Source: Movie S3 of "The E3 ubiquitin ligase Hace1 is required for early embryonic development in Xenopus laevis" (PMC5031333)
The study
The authors alter the levels of Hace1, an enzyme known from earlier work to target active (GTP-bound) Rac1 for degradation, and of Rac1 itself in Xenopus laevis embryos, and examine early development.

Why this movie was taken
It is the active-Rac1 condition, to be compared with an uninjected embryo and a HACE1 morpholino embryo. At the four-cell stage the right dorsal blastomere received rac1-V12 mRNA (constitutively active Rac1, 10 pg) plus gfp mRNA (90 pg); the left received gfp mRNA alone. One whole live embryo lies dorsal side up in an agarose groove that presses on its sides. Ordinary stereomicroscope colour view; no fluorescence is shown. As in the paper's stills, the view should be dorsal with anterior to the top, and the white dotted line marks the midline. Imaging began around stage 13-14, one image every 5 min; there is no printed clock or scale bar.

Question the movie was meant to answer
How does neural tube closure proceed on the rac1-V12 injected side compared with the other side?

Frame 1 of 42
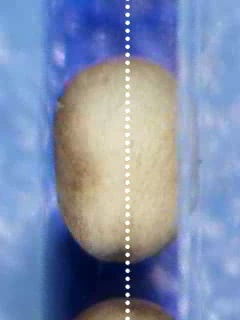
This embryo is at the start of neurulation, when the dorsal ectoderm is a neural plate that must roll into a tube. In Xenopus, the plate normally narrows and lengthens as its cells intercalate toward the midline. Superficial cells constrict their apices, which concentrates their cortical pigment, and the folds rise at the plate borders, move medially with the adjoining epidermis, and fuse.

Rac1 builds branched actin for protrusions and helps remodel cell contacts, so cells need it switched on and off at the right place and time. Rac1-V12 cannot hydrolyse its GTP and stays active, which should partly mimic losing Hace1's removal of active Rac1. The embryo's right side carries it, while the left, with GFP alone, serves as an internal control.

At present the dorsal surface is smooth and broad, with no raised fold, groove or pigment line on either side of the midline, consistent with an open, nearly flat plate at stage 13-14. The small dark notch at the posterior end is probably the closing blastopore. The left flank carries a darker pigment patch, but without a fold this is more likely uneven maternal pigment than constriction. The embryo's oblong shape partly reflects squeezing by the agarose, so it cannot be read as axial extension alone.

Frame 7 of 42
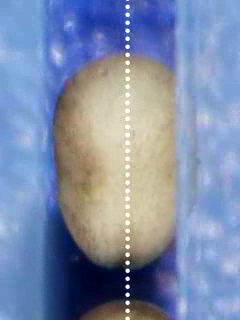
Tissue on both sides is already converging on the midline, but more slowly on the rac1-V12 side. Over about 30 minutes, surface marks on the control-side trunk move medially by about 4% of body width and the pigmented flank narrows the pale dorsal area there. Marks on the injected side also move medially, by only about 2%. The two sides travel in opposite directions and marks at the midline hardly shift, so this is ectoderm converging and not the embryo rolling. Persistent Rac1 activity may be slowing the cell rearrangements, but the injected flank turns away against the agarose wall, which foreshortens its movement, so the difference is provisional.

The embryo gains roughly 4% in length along its anterior-posterior axis, as expected when midline tissues converge and extend. The posterior end tapers and the dark notch, probably the blastopore, moves back with it. Most of the posterior gain comes in the first 10–15 minutes, before the head end begins to advance, so part of it could be settling in the groove. Neither side has raised a clear fold; the plate remains open.

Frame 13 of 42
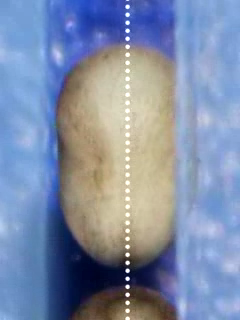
The control-side ectoderm is now clearly moving toward the midline. Over about 30 minutes the pigmented flank and its small surface marks travel medially together, by roughly a tenth of the visible body width at mid-trunk, and the border with the pale dorsal tissue sharpens and extends toward the head. Marks at the midline hardly shift sideways, which supports tissue convergence over whole-embryo rolling. This border probably lies near the plate edge, where epidermis is drawn in as the plate narrows, but no raised fold is evident. The left flank also becomes slightly waisted at mid-trunk, perhaps because tissue is being pulled dorsally.

The rac1-V12 side shows no matching border, yet its surface marks do move medially, at somewhat under half the control side's speed. Convergence there is therefore slowed, not absent, and the asymmetry has lasted through both half-hours. That fits persistent Rac1 activity hampering cell rearrangement, though foreshortening against the agarose wall could exaggerate the gap.

The embryo lengthens by about another 3%, now mainly at the head end. A dark anterior mark moves forward faster than the tip, suggesting surface stretching or a slight pitch.

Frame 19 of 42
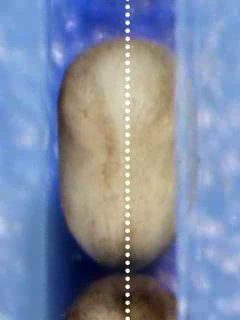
The neural plate is taking on a keyhole shape, broad at the future brain and narrow at the trunk. On the control side, its probable border sharpens into an oblique pigmented line, and the trunk flank carries its marks medially by up to nearly a tenth of body width, while specks at the midline shift much less. The line's darkening probably reflects apical constriction or early folding, though crowding of pigmented epidermis could look similar.

The rac1-V12 side now speeds up. Its trunk marks move medially about twice as far as in the previous half-hour, at roughly three quarters of the control side's pace, and a fainter oblique border emerges late in the interval between the pale head plate and trunk. This border still lies clearly farther from the midline than its control counterpart, and in the head the injected tissue advances only about half as far. That fits a late start to convergence, perhaps because persistent Rac1 activity disrupts contact remodelling, although the agarose still hides part of this flank.

The embryo lengthens by roughly 3%, almost entirely headward, and the anterior mark disappears toward the tip. No folds have met.

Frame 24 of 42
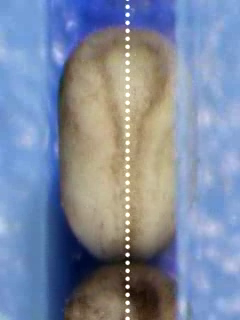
The neural plate is now bending into folds on both sides. Pigmented bands outline the keyhole, joining across the front of the brain plate and flanking a narrow trunk groove. Darkening along the bands probably combines pigment concentrated by apical constriction with shading from raised folds. The control border keeps moving medially, closing roughly a third of its remaining distance to the midline at mid-trunk.

The rac1-V12 side changes most in appearance: its oblique border sharpens, swings medially and extends along the trunk within about 25 minutes, although the flank behind it still moves a little more slowly than the control flank. Opposite borders approach each other, so rolling cannot explain both movements. At mid-trunk the injected border now lies about as close to the midline as the control's, so the trunk has largely caught up. In the head it remains clearly more lateral, by about 40 to 35 parts against the control's 28 to 23, perhaps because Rac1-V12 dose or sensitivity varies along the axis.

The embryo lengthens by about 3%. The posterior end also shifts headward, so the head's advance is part extension and part displacement, probably helped by the neighbouring embryo pressing from behind. The brain plate remains open.

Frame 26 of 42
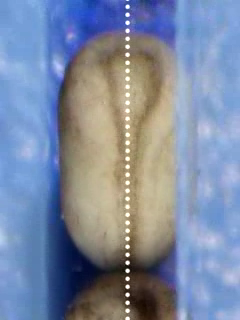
Neural folding is now fastest in the head, where the brain plate narrows by about a sixth in roughly 10 minutes. Both borders move inward by similar amounts, so this is real convergence and not rolling. The bands also darken, consistent with steeper folds and continued apical constriction, though shading contributes. The front border shifts backward relative to the head tip, suggesting that the anterior fold is drawing in as well, or that the head is pitching slightly.

The rac1-V12 fold therefore advances at about the control fold's pace but from a more lateral start, remaining about one and a half times as far from the marked midline in the head. This points to a lag set up earlier, not a block; the injected cells can evidently still bend and converge. In the trunk, both pigmented bands close in on the midline, and the groove narrows with little asymmetry.

The embryo lengthens by only about 1%. It does not slide backward: the agarose walls and floor shift tailward past both embryos together, so the view is now following the embryo, which keeps advancing headward along the groove, probably pushed from behind. The folds remain apart in the head.

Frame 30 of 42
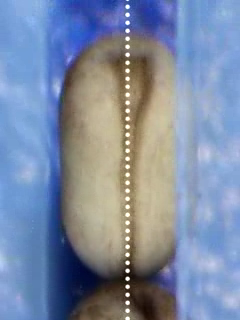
The neural folds are moving toward closure along the whole axis. In about 20 minutes, the trunk groove loses up to nearly half its width and the brain plate about a third. The plate floor darkens as the gap shrinks, suggesting that superficial cells are concentrating pigment by apical constriction while the trough deepens, although shading from the steeper folds contributes. Epidermis follows the folds medially on both sides, and an irregular pigment patch on the control trunk border merges into a straight edge.

Both head folds advance steadily, by about a tenth of body width each, the control only slightly farther. Because it started closer, the control fold halves its distance to the marked midline, while the rac1-V12 fold covers about a quarter of its own and still bows outward around the brain plate. The injected side is therefore neither catching up nor falling much further behind; the brain plate closes toward an axis displaced to the injected side. The trunk groove is nearly centred on the drawn midline, so a misplaced line alone does not explain the head offset, although a slight turn of the head could. Persistent Rac1 activity probably delayed this fold without preventing bending.

The embryo lengthens by about 3% while still moving headward along the groove. Fusion is not evident.

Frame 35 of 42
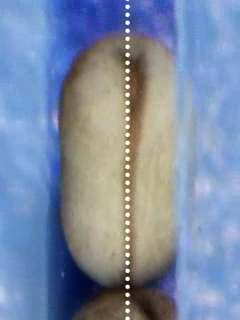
The head folds are now nearing contact, and the brain plate visible between them shrinks to a narrow dark trough. Over about 25 minutes the gap roughly halves while the front band draws in to a small dark notch, so the anterior rim is closing along with the sides. The floor looks darker as it narrows, as expected if constricted, pigmented apices sink into a deepening trough, though shading adds to this.

In the head, the control fold reaches the marked midline. The rac1-V12 fold covers about a third of its remaining distance and loses much of its outward bow, so nearly all of the remaining trough lies on the injected side. Both folds advance by similar amounts, again favouring a persistent lag over a block: constitutive Rac1 activity probably slowed early convergence, yet left enough contractility to straighten the fold.

The trunk groove narrows only slightly, and fusion cannot be confirmed there. The embryo lengthens by about 4%. Relative to the agarose, both it and its neighbour move headward, the head end faster than the tail, so the row of embryos is sliding along the groove while this one extends.

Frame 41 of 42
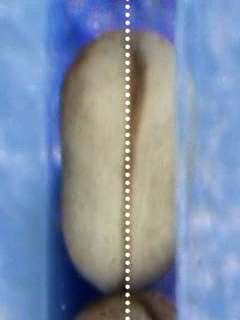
The neural folds are closing in the trunk, while the dark trough over the brain region almost stops narrowing. Over about 30 minutes the rac1-V12 mid-trunk border moves up to the midline, and the groove thins to a dark seam that mostly lies under the dotted line, so fusion cannot be confirmed. The seam stays widest toward the head. Marks on both flanks still move medially by a few percent of body width, which argues against rolling and shows that epidermis is still being drawn in.

In the head, the control fold stays at the marked midline, and its share of the dark front notch fades as the anterior rim smooths. The rac1-V12 fold hardly advances, so a dark band about a fifth of body width remains, mostly on its side. This need not be an arrest: in the study's uninjected embryo a head band of nearly the same width also persists for about 90 minutes after the folds' fast approach, but is centred on the midline. The band may therefore be a pigmented furrow along folds already close together, and the clearer effect of Rac1-V12 is its displacement, inherited from the earlier lag. Impaired final apposition remains possible.

The embryo lengthens by about 3% as it continues headward along the groove.

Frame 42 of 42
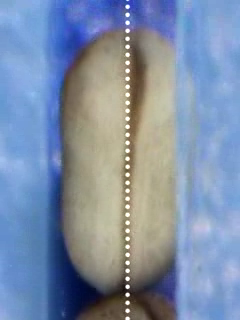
The neural tube has not visibly changed over these last 5 minutes. The control head fold stays at the marked midline, while the rac1-V12 fold stays lateral to it, with a dark band between them that tapers into the trunk seam. Whether that band is an open slit or a pigmented furrow over closely apposed folds cannot be told from the surface. The embryo again shifts headward past the agarose, with no clear change in length.

The head band's steady width therefore continues, and so short an interval cannot distinguish arrest, slow closure or the normal pause seen in the uninjected embryo. Across the movie, the injected side converges more slowly at first, then bends and advances at nearly the control pace, leaving the head seam displaced to its side. That fits persistent Rac1 activity delaying early convergence, perhaps by disturbing cell-contact remodelling, rather than blocking folding. The mechanism remains a guess, since neither actin nor junctions are visible.

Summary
The embryo's neural plate becomes a tube by narrowing, bending at its borders and bringing two folds together, while the body lengthens. In Xenopus, cell intercalation and apical constriction normally drive this, the first mainly early and posteriorly, the second later along the whole plate (PMC9340557). The plate starts flat and open (frame 1, 0 min). During the first 60 min both flanks move toward the midline, the rac1-V12 flank less than half as far; it then speeds up and shows a border around 90 min. By about 115–125 min, pigmented folds outline a keyhole-shaped plate, and the trunk is nearly symmetric while the injected head fold lies farther out. The two head folds then advance at similar speeds until the control fold reaches the marked midline by 170 min. By 200 min the trunk groove has thinned to a seam, and a dark head band remains, displaced to the injected side, through the end (205 min). The embryo lengthens by a little over a quarter. Persistent Rac1 activity probably slows early convergence, but its cellular target is not visible.

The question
The rac1-V12 side converges and folds, but late. Its flank moves at about 40% of the control side's speed for the first hour and three quarters of it until about 115 min, and matches it roughly thereafter. The trunk catches up; the head does not, and its fold is about one and a half times as far from the marked midline at frame 26. From frame 24 on, the midpoint between the head folds stays about 6% of body width toward the injected side, so the lag neither grows nor shrinks. In the uninjected embryo both flanks move at similar speeds and the head folds meet symmetrically. In the HACE1 morpholino embryo the right side also lags, more strongly. The movie thus supports delay, not a block. It cannot show whether the head finally closes: the uninjected embryo also keeps a dark head band of similar width for about 90 min, so a dark band is no proof of an open slit. It is one embryo, the midline is drawn, GFP targeting is unseen, and agarose foreshortens the injected flank.

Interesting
1. The head keeps its lag while the trunk catches up. Brain folds may need tighter Rac1 control, or may carry more mRNA. In other work, loss of apical constriction harms anterior closure most, and prolonged intercalation can compensate posteriorly (PMC9340557). The difference is clear here, its cause uncertain. Mapping GFP and active Rac1 along the axis, with graded doses, would test this.

2. The injected fold still darkens, bends and advances at the control fold's pace. Apical constriction may therefore survive constitutive Rac1 activity, with early convergence more sensitive. I am moderately sure of the early slowing and of bending, less of constriction, because shading also darkens folds. Membrane-labelled live imaging could measure apical area, intercalation and protrusions on both sides.

3. The control head fold moves right up to the marked midline, closer than either fold in the uninjected embryo. Perhaps each side advances on its own schedule and the seam forms where they meet; a turned head or misplaced line could look the same. Confidence is low. Tracking notochord-referenced cells in loosely mounted embryos, with injected sides swapped, and sectioning at the end would test this and show whether the roof has closed.

